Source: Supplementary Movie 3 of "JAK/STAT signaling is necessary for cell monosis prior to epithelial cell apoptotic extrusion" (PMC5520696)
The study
The authors use 3D imaging of fixed tissue and live imaging of cultured Drosophila ovarian follicles to study polar cells, specialised somatic cells at the follicle poles. They were already known to be produced in excess and reduced to two per pole by apoptosis. The study also tests JAK/STAT signalling.

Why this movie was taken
To follow a group of three polar cells live in a young (stage 3-4) follicle from knock-in flies carrying ECad:GFP, which marks adherens junctions. The flies also carry a PH:ChFP membrane marker, but this movie concerns the ECad:GFP signal. Single panel, inverted grey scale (darker means more signal), seen from the top, along the apical-basal axis, at the subapical level. Surrounding cells are follicle cells. Printed 'SP' labels give the number of sides of one polar cell's subapical outline. Each frame is a projection of a few confocal slices, 5 min apart, 310 min in all; the file may contain repeated or held frames. No clock or scale bar is visible in the two frames checked.

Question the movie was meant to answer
What, if anything, happens over time to the subapical outlines, areas and contacts of the polar cells and their neighbours?

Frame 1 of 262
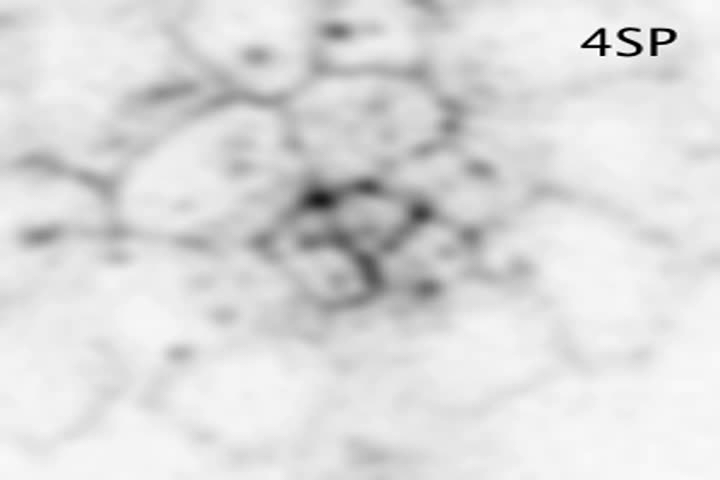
The system is one pole of a young egg chamber, where a single-layered follicular epithelium encloses the germline, its apical side facing inward. Polar cells sit within this layer and are known to act as a signalling centre: they secrete the ligand Unpaired, which activates JAK/STAT in nearby cells. They are produced in excess and cut to two per pole by apoptosis, which in earlier work depends on that same signalling. Three remain here, so one is presumably surplus. ECad:GFP marks the adherens junctions that bind each cell to its neighbours, so it reports whether a polar cell's apical outline and contacts change, perhaps before it is lost.

For now the group is still joined in the epithelium. The polar cells form a tight cluster of small apices, with ECad concentrated along their shared borders and at several vertices, while the surrounding follicle cells have much larger apices and fainter junctions. This fits stronger cadherin adhesion among polar cells, although overlapping membranes in the projection could darken some spots. Two outlines are clear and the third is harder to trace. The tracked cell is scored as four-sided, meaning four subapical contacts, but a single frame cannot show whether it is the one destined to die.

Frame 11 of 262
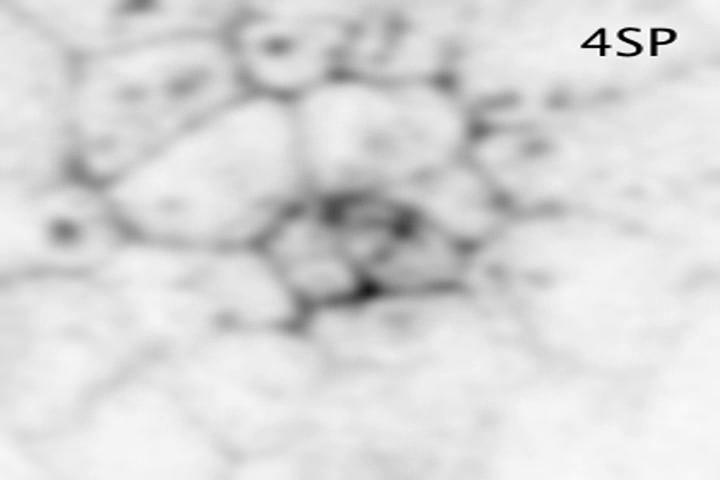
The three polar cells stay attached but now resolve into a clear arrangement, settling the earlier doubt about the third outline: one cell is wedged between two sisters. Over these few time points (roughly 10-15 min), the middle cell's ECad-rich outline tapers to a tip between its flanking sisters, which meet each other just beyond it. The middle cell is probably the one scored, since it still reads as four-sided: two contacts with sisters and perhaps two with follicle cells.

ECad stays strongest around this middle cell and where the two sisters meet the follicle epithelium, so adhesion is intact. An ECad spot inside its outline, seen for part of the interval, could be internalised cadherin or junction from another level. Its outline then looks flatter and less distinct, but junctions sharpen across the surrounding epithelium at the same time, so a shift in optical level may explain this. Neither loss of a contact nor lasting apical shrinkage is established yet.

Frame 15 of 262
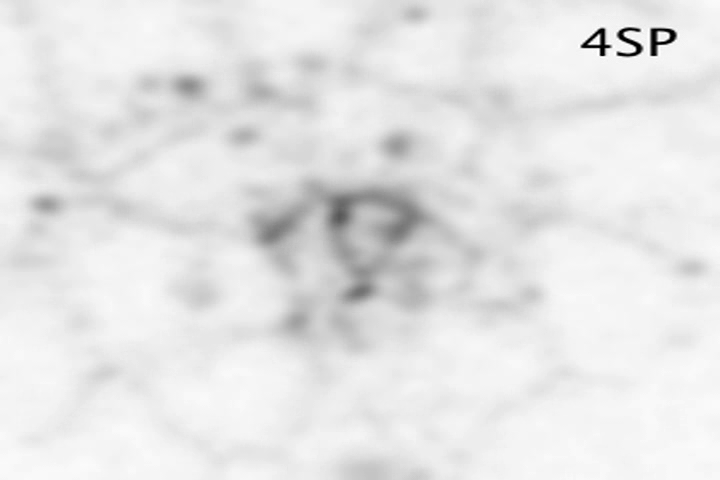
The middle polar cell still has its full subapical outline and its grip on both sisters, so it was not constricting when it last looked flattened. Across what is probably a single 5-minute step, its ECad belt reads again as a closed loop, broad on the follicle-cell side and tapering between the two sisters. Beyond the tip, a short ECad-rich spot remains where the sisters appear to meet. Follicle cell junctions fade across the whole field at the same moment, so a change in optical level explains the difference better than growth or cadherin loss, and supports the earlier suspicion about the flattened shape.

At this level, ECad remains far stronger around the middle cell than between follicle cells, which fits tighter adhesion within the polar group. Its denser patches lie near the corners of the broad side, where sisters and follicle cells probably converge. The cell is still scored four-sided: no contact has demonstrably been lost, and nothing here yet marks it for death.

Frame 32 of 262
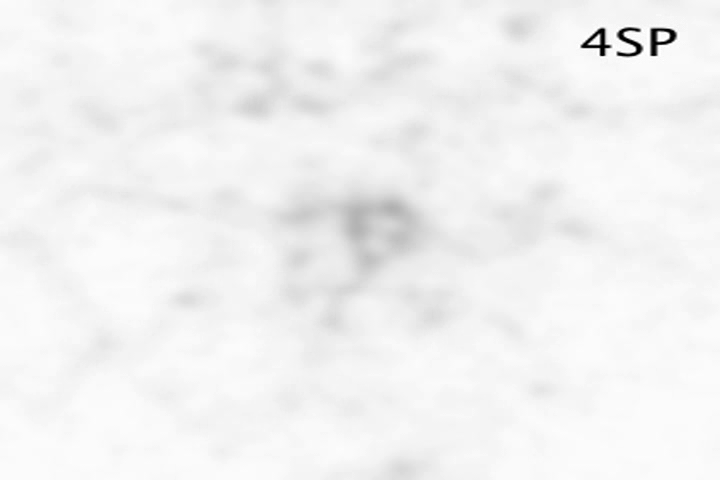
The middle polar cell keeps its place between its sisters over roughly 20 minutes, still joined to both. Its ECad belt changes from a rounded loop to a compact wedge, and the space it encloses looks somewhat smaller. This could be early subapical constriction, perhaps driven by actomyosin, which is not labelled here. The narrowing fluctuates, however, and the final weakening affects follicle cell junctions too, so it probably reflects a change in optical level or signal rather than junction disassembly.

Mid-interval, ECad is densest at the two corners facing the follicle epithelium, then is seen all around the cell, so this enrichment is transient or depends on level. A short sister-sister contact continues beyond the wedge's tip. Sharper junctions now show one large follicle cell along most of the broad side, which weakens my suggestion of two follicle cell contacts there; the fourth contact remains unresolved. The score stays at four, with no demonstrable loss of a neighbour.

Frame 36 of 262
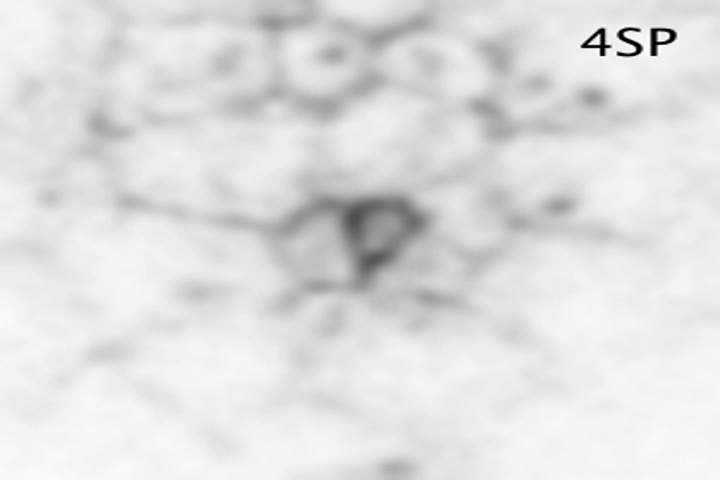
The middle polar cell still holds a complete adherens belt and all its neighbours, so the weakening seen just before was not junction disassembly. In a single 5-minute step, ECad sharpens in the follicle cells as well as the polar cells, which points to a change in optical level or signal rather than new cadherin. The belt encloses an open, wedge-shaped apex that is about two-fifths smaller than the rounded loop of 25 minutes earlier. The narrowing is therefore real in outline, although one wedge cannot show whether it is lasting constriction or a slow fluctuation.

The cell's fourth contact is now easier to place. A faint follicle cell junction seems to reach its outer corner, where the belt has a short bevelled side. The cell probably touches two sisters, the large follicle cell along its broad side, and a second follicle cell at that corner, matching the score of four. Beyond the tapered tip, the sisters share only a short ECad-rich contact before the far follicle cell border. ECad is much stronger around the middle cell than along the sisters' outer borders, so it remains firmly anchored.

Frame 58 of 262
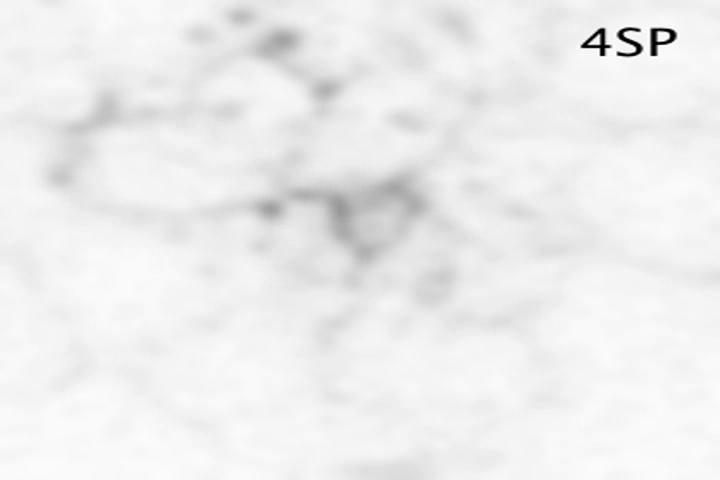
The middle polar cell remains anchored between its two sisters over roughly 25 minutes, with no lasting loss of a contact, and its apex slowly widens instead of shrinking further. Its ECad belt passes from an open wedge through a rounder loop and back to a wedge, and the space it encloses grows by about a third, though not back to the size of the first loops. This suggests a junctional outline that fluctuates, perhaps with changing cortical tension, rather than one that is progressively constricting.

The sisters' contact beyond its tip becomes clearer late in the interval, as a short ECad-rich stem reaching the far follicle cell border, then is barely visible. Because ECad also fades across the follicle cells and the sisters' outer borders at the end, a change in optical level or signal is likelier than junction disassembly. Midway, a follicle cell junction running into the middle cell's outer corner supports the second follicle cell contact inferred earlier and the unchanged score of four. Brief ECad patches inside the belt could be internalised cadherin or tilted membrane.

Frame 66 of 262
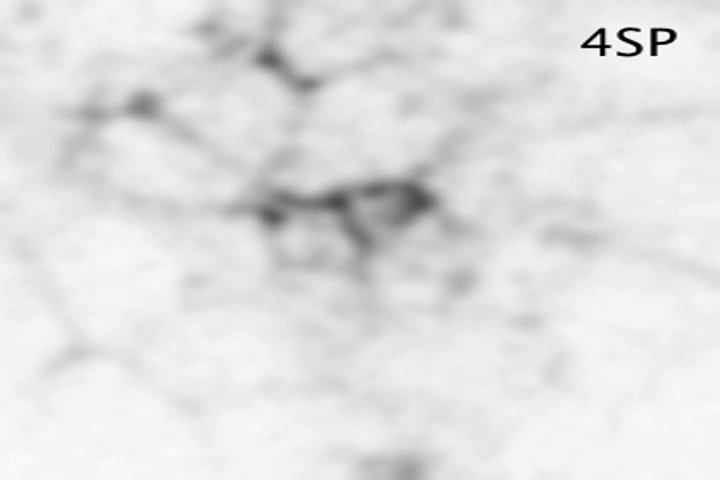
The middle polar cell stays joined to both sisters over about 10 minutes, while its subapical outline tightens from a rounded wedge into a flatter, more angular one enclosing less space. Its belt first thickens around a hazy interior, then resolves into a firm edge along the follicle cell side, a dense outer corner and a clear border with one sister, leaving the border with the other fainter. This could be a pulse of subapical contraction, but similar narrowing has reversed before, so it is not yet commitment to loss.

That first sister is now better outlined: it has a small apex, with an ECad-rich border toward the follicle epithelium ending where several follicle cell junctions converge. Strong ECad is therefore not confined to the middle cell, as I had suggested, but extends along this sister's outer border. Follicle cell junctions also sharpen, so part of the gain probably reflects optical level. The score remains four.

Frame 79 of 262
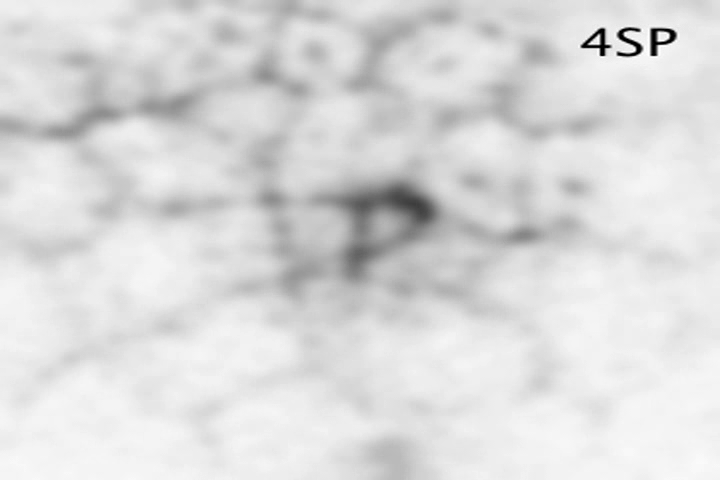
The middle polar cell keeps its apex and its grip on both sisters over roughly 15 minutes, so the tightening just described has not carried through to loss. Partway, its belt appears as a small hook at the follicle cell side, while one sister shows a complete box-like outline and a long ECad-rich border running past the hook to the far follicle cell junction. By the next time point the wedge is back, and it then settles into a triangle enclosing the same area, still smaller than the open wedge of 25 minutes earlier. A real withdrawal and re-expansion within minutes is possible, but junctions shift across the whole follicular epithelium too, so a different optical level is likelier.

ECad is now densest on the middle cell's follicle cell side and outer corner, while that sister's outer border has faded, so the strong signal I noted there was transient or level-dependent. Beyond the tip, a short ECad-rich stem still marks the sisters' contact. The score stays at four; no neighbour is demonstrably lost.

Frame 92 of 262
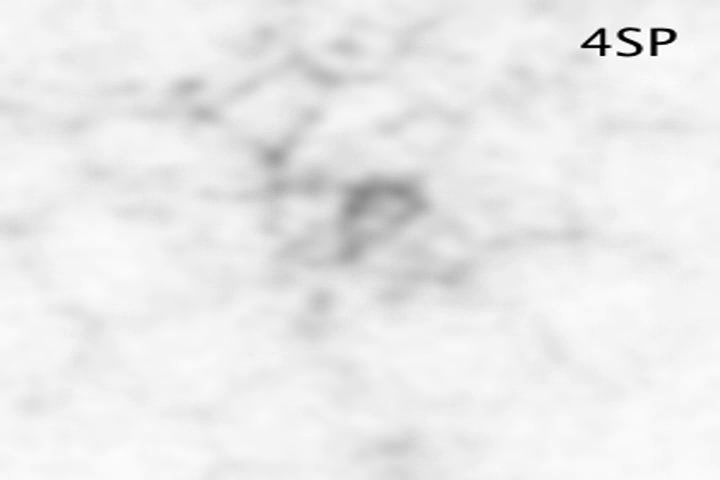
The middle polar cell narrows its subapical outline for a third time without losing its place between its sisters. Over roughly 15 minutes its ECad belt goes from a triangle to a rounder loop with a dense outer corner, then to a slanted, slit-like loop enclosing very little space, and finally to a faint but more open wedge. A contraction pulse that relaxes would fit, but ECad also drops across the follicle epithelium in that last step, so part of the reopening probably reflects optical level. The fading is not evidence of junction disassembly.

Midway, both sisters show box-like apices on either side of a longer ECad-rich stem that reaches the far follicle cell border. As the middle cell's tip draws back, the sisters seem to share more contact, which is how neighbours could close over a shrinking apex. The wedge then tapers down again, so this gain does not persist. The score remains four, with no contact demonstrably lost.

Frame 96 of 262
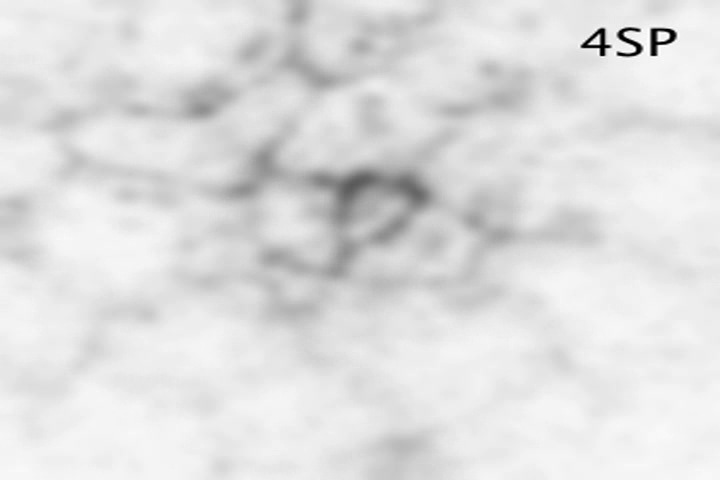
The middle polar cell keeps a closed adherens belt and contact with both sisters, so the fading just before was not junction disassembly. In a single 5-minute step, ECad sharpens around the polar cells and across the follicular epithelium, pointing to optical level or signal rather than new cadherin. The belt now encloses a clearly wider apex, roughly half as large again as over the preceding half hour, which argues against continued constriction, although the change of level may exaggerate it.

All three polar cells are now resolved: the sisters form box-like apices on either side of the middle cell, which ends short of the far follicle cell border. An ECad-rich stem, where the sisters adhere directly, spans the gap. I said their longer contact did not persist, but part of that faint wedge was probably this stem, so the contact may have been there throughout.

A faint follicle cell junction approaches the middle cell's outer corner, again supporting two follicle cell and two sister contacts, as the unchanged score of four implies. The spot inside one sister could be internalised cadherin.

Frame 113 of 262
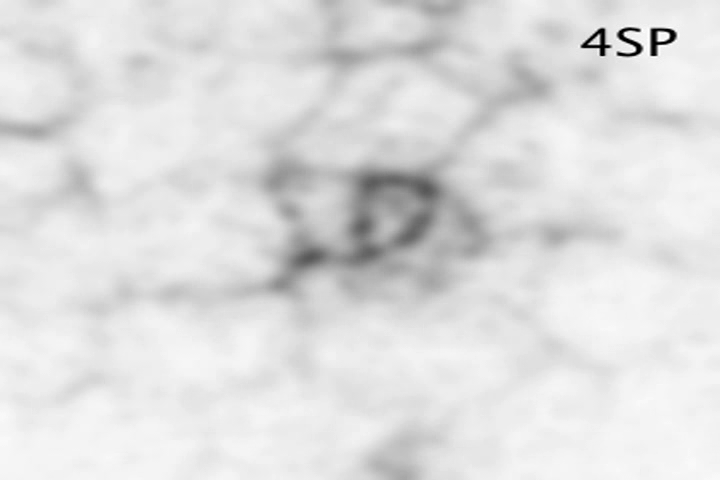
The middle polar cell is opening its apex, not closing it. Over roughly 20 minutes its ECad belt passes from a slanted loop through a sharper triangle to a broader, D-shaped loop. The enclosed area first dips by about a quarter, then widens step by step until the apex is about as broad as in the first 20 minutes of the movie. This fits a fluctuating cortex, with optical level contributing, better than sustained constriction; the two-fifths narrowing seen early on was not lasting.

The sisters' contact also changes. Their ECad-rich stem shortens to a dense spot at the middle cell's tip, reappears, and is then hardly distinguishable as the cell's rounded end comes close to the far follicle cell border. The sisters are therefore not steadily closing over the middle cell, weakening my suggestion of a lasting longer contact. Actually reaching that border could add a follicle cell contact, but the score remains four.

One sister is now outlined by patchy ECad, densest near its far corner where a follicle cell junction joins; the other's outline is hazier. No polar cell has lost its place.

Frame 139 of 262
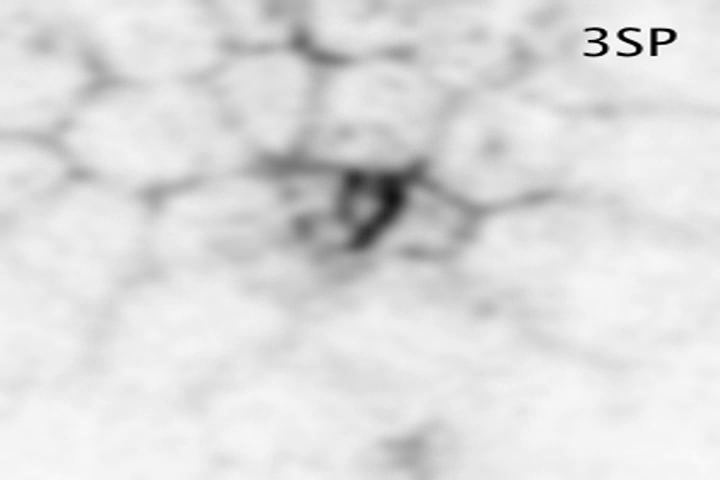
The middle polar cell now seems to be losing a neighbour as its apex shrinks: its score drops from four to three midway through roughly 30 minutes, about 150 minutes into the movie, and stays there. The D-shaped loop becomes a narrow box, a slanted oval, then a compact triangle enclosing about half the area. The lost contact is probably with the second follicle cell. The short bevel at the outer corner is no longer distinct, and a follicle cell junction now meets the belt there at a point, leaving two sisters and the large follicle cell.

ECad concentrates along the border with the sister nearest that corner, first as a dense spot, then as a thick band. It outweighs the opposite border by about a quarter through several changes in follicle cell sharpness, and the belt as a whole rises from about two and a half to four times the follicle cell junctions, so optical level alone is an unlikely explanation. Junction shortening may be packing cadherin together, perhaps under actomyosin tension. The smaller area has not recovered over several time points, which favours constriction more than the earlier fluctuations did, but the cell remains anchored and nothing here shows apoptosis.

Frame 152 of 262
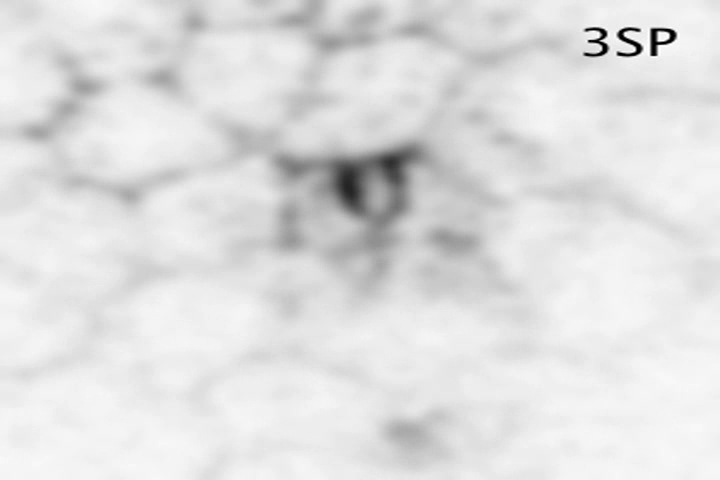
The middle polar cell keeps three contacts and a small apex over roughly 15 minutes, so the loss of a neighbour is holding while the apex still changes shape. Its ECad belt first draws in to a triangle around a tiny opening, then lengthens into an oval, and ends as a narrow oval. The apex therefore reopens partly, as a pulsing cortex might do, and closure is not steady.

The sisters' direct contact is clearest midway: a short ECad-rich stem joins the base of the oval to the far follicle cell border, with both sisters flanking it. This fits a cell held by two sisters and one follicle cell, and cut off from the far side. An ECad bridge across the oval at that moment could be infolded membrane, internalised cadherin or overlapping levels.

ECad is finally densest along the border with the opposite sister, so the one-sided thickening I linked to junction shortening was not lasting. The far junctions blur at the same time, suggesting a shift in optical level. Nothing shows apoptosis.

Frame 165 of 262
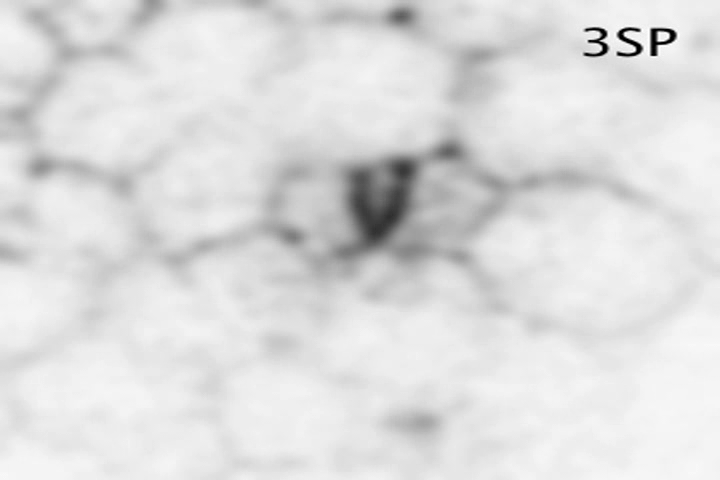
The middle polar cell's lost contact now has a visible counterpart: the sister at its outer corner has come to border the large follicle cell. The follicle cell junction that once met the middle cell's belt now ends at an ECad-rich vertex a short way along the sister's edge. The second follicle cell is therefore separated from the middle cell, which fits a neighbour exchange and the steady score of three.

Over roughly 15 minutes, the middle cell's apex rounds into a thick ring, tightens around a tiny opening, then stretches into a narrow wedge. It remains small but has not closed, so constriction still looks pulsatile. ECad is finally dense along both sister borders and weaker along the follicle cell side, so the cell is held mainly by its sisters; the one-sided enrichment seen before did not last.

Both sisters now show broader, closed apices flanking it. Their direct contact lengthens as the ring tightens, then shrinks almost to a point as the wedge nears the far follicle cell border, so they are not steadily closing over it. Shifting optical level may contribute.

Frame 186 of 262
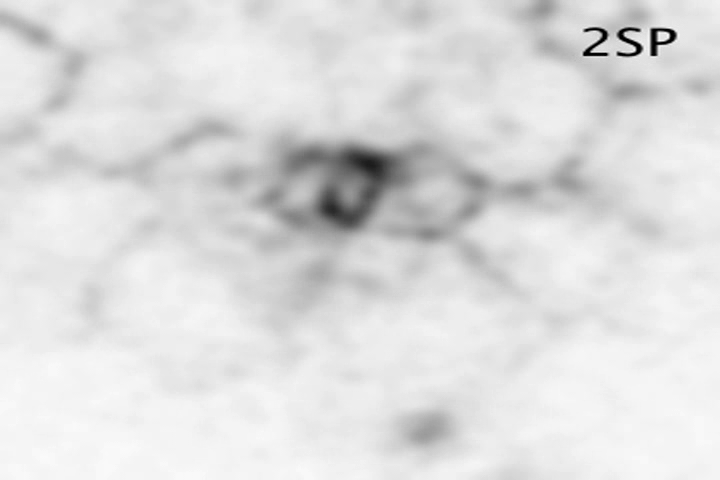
The middle polar cell loses another neighbour over roughly 25 minutes: late in the interval its score falls from three to two, and it is now probably enclosed by its sisters alone. Its apex goes from a wedge with a broad follicle cell side to a slanted oval, whose end on that side narrows to a dense ECad corner. By the end, the border of the sister away from the old outer corner runs along the follicle cell side to that corner. The sisters are therefore probably meeting there, cutting off the large follicle cell, though the new junction itself is not resolved.

The loop widens before ending compact, so contacts are lost stepwise while area still fluctuates. ECad again thickens along the border with the outer-corner sister, so the asymmetry I dismissed as short-lived is recurrent. Shrinking junctions could concentrate cadherin there, perhaps under actomyosin tension, although overlapping membranes may add signal. The sisters' apices remain open on either side, and the middle cell is still anchored, with no visible sign of apoptosis.

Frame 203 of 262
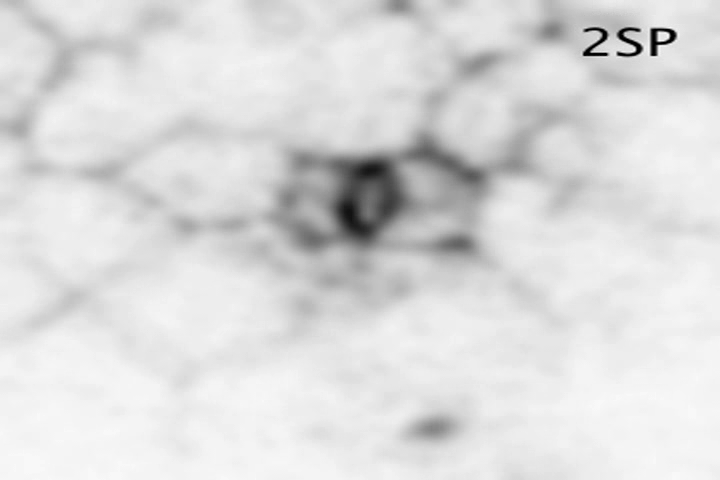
The middle polar cell stays at two contacts over roughly 20 minutes, so it has not regained the follicle cells, and its shape now fits enclosure by its two sisters. Its ECad belt narrows, becomes patchy with an apparent gap on one side, reopens as a rounder loop, then closes into a thick, slender lens. Two curved borders meeting at two ends is the outline expected of a cell gripped by only two neighbours. The ends still lie close to the group's outer borders, so any sister-sister junctions there must be very short and are not clearly resolved.

Area again rebounds before shrinking, so contact loss is more persistent than constriction. The gap heals by the next time point, arguing against lasting junction disassembly. A short ECad-rich spur projects into the outer-corner sister, then disappears; it could be folded membrane or cadherin being internalised. ECad finally lines both sister borders heavily, so the one-sided enrichment is again transient. The cell remains anchored, with no visible sign of apoptosis.

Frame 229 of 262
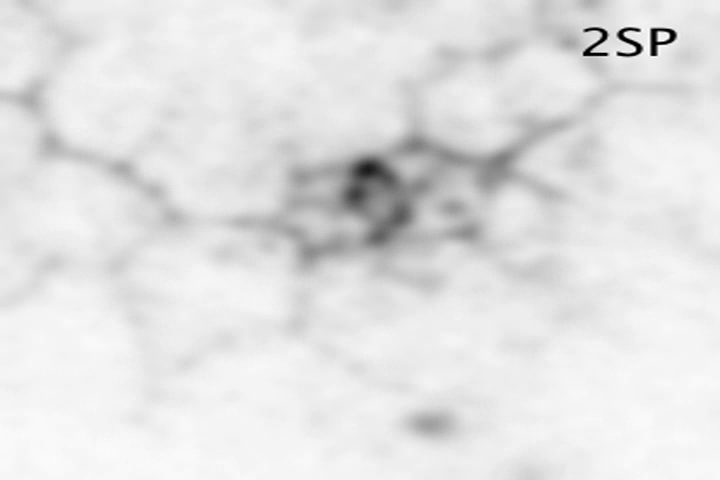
The middle polar cell stays enclosed by its two sisters over roughly 25-30 minutes, but its junctional belt becomes less uniform. The score holds at two. The thick lens first compacts around a tiny opening, with ECad concentrated in a crescent along one sister's border. The loop then partly reopens, and the crescent gives way to separate patches, densest at the end facing the large follicle cell.

The final loop is fainter and beaded, while several follicle cell junctions remain sharp, so optical level is a less complete explanation than before. ECad may be clustering or being removed as the belt remodels, but earlier gaps healed and this patchiness spans only about two time points. Spots inside the sister opposite the crescent could be internalised cadherin or folded membrane; nothing identifies them as fragments of the middle cell.

Both sisters still flank the middle cell and the loop has not closed, so enclosure persists without completed apical loss or visible apoptosis.

